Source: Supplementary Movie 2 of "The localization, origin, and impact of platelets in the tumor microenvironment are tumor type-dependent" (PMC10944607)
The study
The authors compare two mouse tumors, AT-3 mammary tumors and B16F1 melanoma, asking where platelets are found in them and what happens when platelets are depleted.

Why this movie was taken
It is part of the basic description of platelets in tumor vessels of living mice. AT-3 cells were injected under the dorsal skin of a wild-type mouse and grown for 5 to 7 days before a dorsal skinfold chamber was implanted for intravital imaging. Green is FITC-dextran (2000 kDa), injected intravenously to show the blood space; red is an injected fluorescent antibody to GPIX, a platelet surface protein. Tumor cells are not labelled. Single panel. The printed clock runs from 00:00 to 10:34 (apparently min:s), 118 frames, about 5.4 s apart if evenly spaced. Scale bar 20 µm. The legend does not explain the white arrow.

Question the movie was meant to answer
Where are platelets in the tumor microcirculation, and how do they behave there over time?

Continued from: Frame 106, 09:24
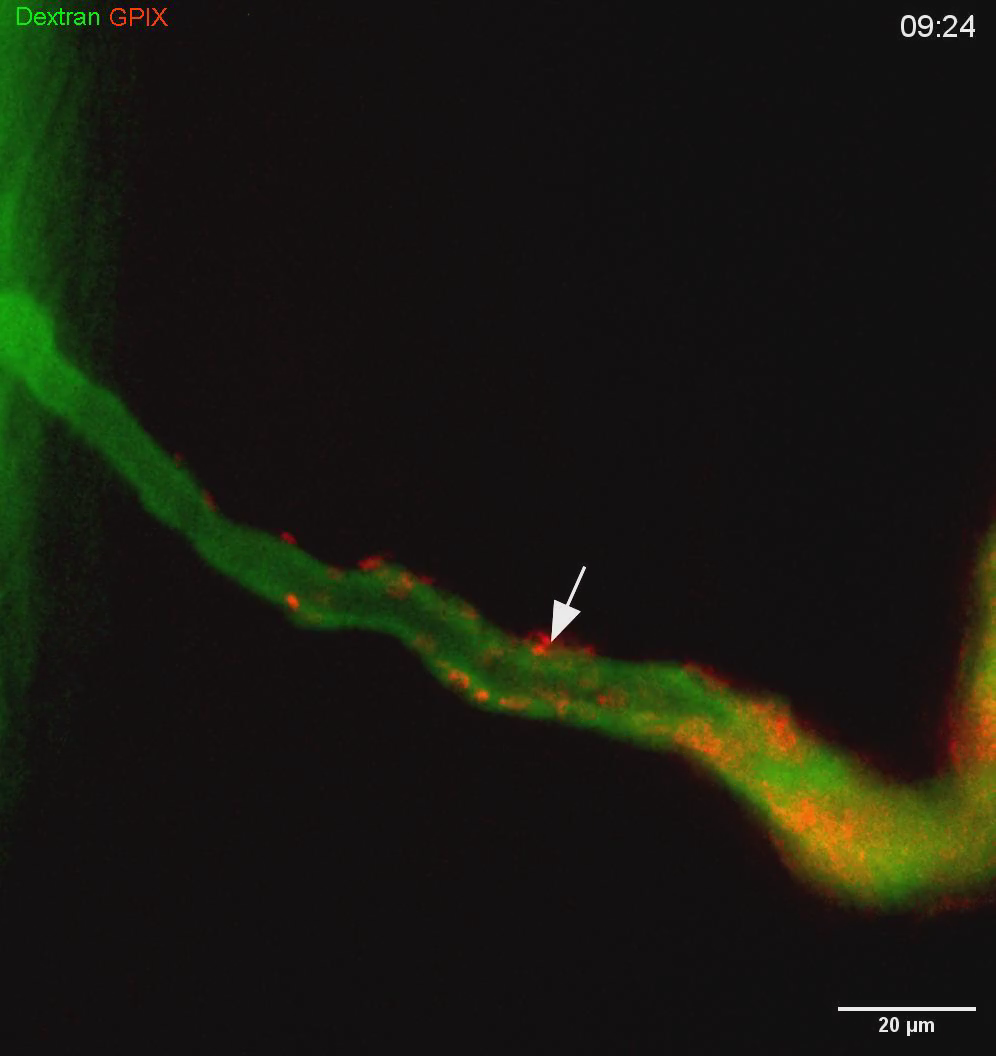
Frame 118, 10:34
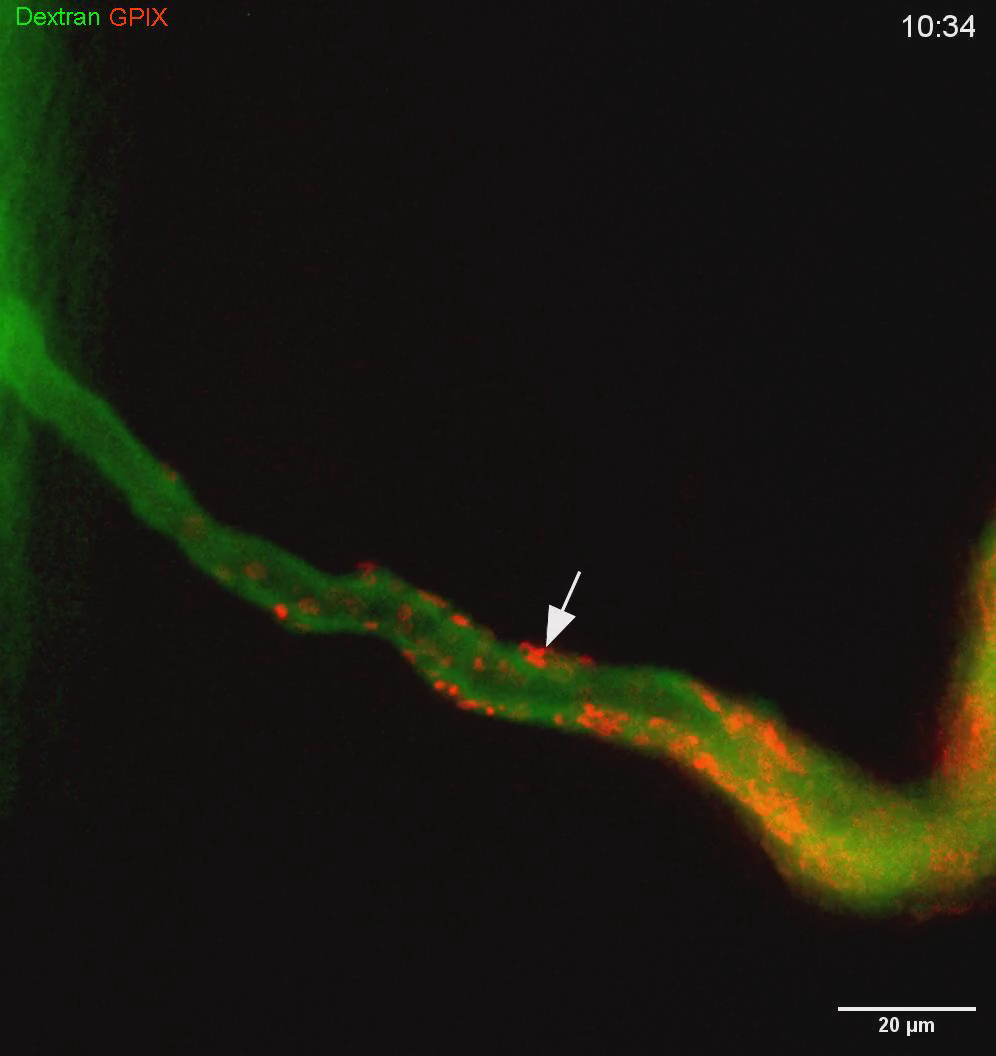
The travelling platelet group has left its site: when focus recovers at 09:29 the mid-lumen stretch beyond the arrow is nearly free of GPIX, and it stays so to 10:34, although wall platelets on both sides are visible. The group probably moved on toward the bend, or out of the focal plane. A compact group seen by 10:34 is a different one, lying on the opposite wall, where spots gather and rearrange from about 09:50.

The arrowed signal ends as a small wall-bound group rather than one compact spot, about twice the area it covered before 08:03 but no longer increasing and far from filling the lumen. The corner platelet nearer the junction also holds. Blood probably still moves past them: dextran briefly brightens in the narrow lumen beside the corner at 10:07, then the darker core returns, as expected if a plasma gap passed between red cells. More faint GPIX spots appear across the narrow stretch at the end, either passing platelets or ones brought into focus.

The 09:24 offset of GPIX outside the wall has largely gone by 09:29, supporting motion rather than exit. The branch stays open without an occlusive thrombus, and GPIX cannot show whether the adherent platelets are activated.

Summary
Circulating platelets reach the wall of this tumor microvessel; some stay for minutes, some shift along it, and others probably touch only briefly. The platelet at the wall corner nearer the junction keeps its place from 00:00 to 10:34 and is the firmest case of long adhesion. The arrowed GPIX spot holds one notch for about five and a half minutes. Between 05:27 and 06:05 it is replaced by, or becomes, a spot 2–3 µm closer to the wide segment, which then stays; from about 08:08 the GPIX area there roughly doubles, so the arrow ends on a small group.

A loose platelet group beyond the arrow keeps one site from about 04:18, then moves roughly 5 µm toward the wide segment between 08:46 and 09:19 and is gone by 09:29. Brief dextran brightenings (01:36, 10:07) suggest continuing flow. No occlusive thrombus appears, and GPIX does not report activation.

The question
Partly answered. Location is clear for this vessel: platelets lie inside the dextran-filled space and along its wall, sparse near the junction and dense in the wide segment and bend. The GPIX offset at 09:24 was probably motion, so exit from the vessel is not shown.

Behaviour differs along the branch. From the arrow onward about 80% of GPIX spots are still in place 11 s later, but near the junction only about 40% are, while the corner platelet there stays sharp, so turnover near the junction is unlikely to be focus alone. In what is apparently the study's non-tumor movie, most GPIX spots change between frames, but its magnification and timing differ, so this is only a rough comparison. Both tracked displacements, of the arrowed signal and of the group, point toward the wide segment, which could reflect flow that way but does not prove it. Focus drift, an abrupt focus change at 04:01 and frames about 5 s apart prevent tracking of passing platelets or exact dwell times. One vessel cannot show how typical this is.

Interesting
1. Platelets occupy the wide segment and bend far more densely than the stretch near the junction throughout. Low shear or locally inflamed endothelium could cause this. I am confident of the pattern despite focus changes, but not of its cause. Measure red-cell velocity with line scans and stain for von Willebrand factor and P-selectin, then test GPIb blockade.

2. A platelet group, sometimes ring-like, holds a site beyond the arrow for over four minutes and then travels toward the wide segment (08:46–09:19). It may ride on a crawling leukocyte or roll as a loose aggregate; the study's legends describe platelets interacting with migrating neutrophils in B16F1 tumors. The movement is fairly clear, the carrier a guess. Add Ly6G or CD45 antibody and a P-selectin or PSGL-1 block, using fast z-stacks.

3. A small dextran-filled stub seems to project from the upper wall of the wide segment, clearest at 02:41–08:03 and moving with the vessel. It could be a perfused sprout base, a side branch leaving focus or a small outpouching. Its persistence is fairly clear, its identity uncertain. Image it in three dimensions over hours with labelled endothelium, and compare platelet-depleted mice.

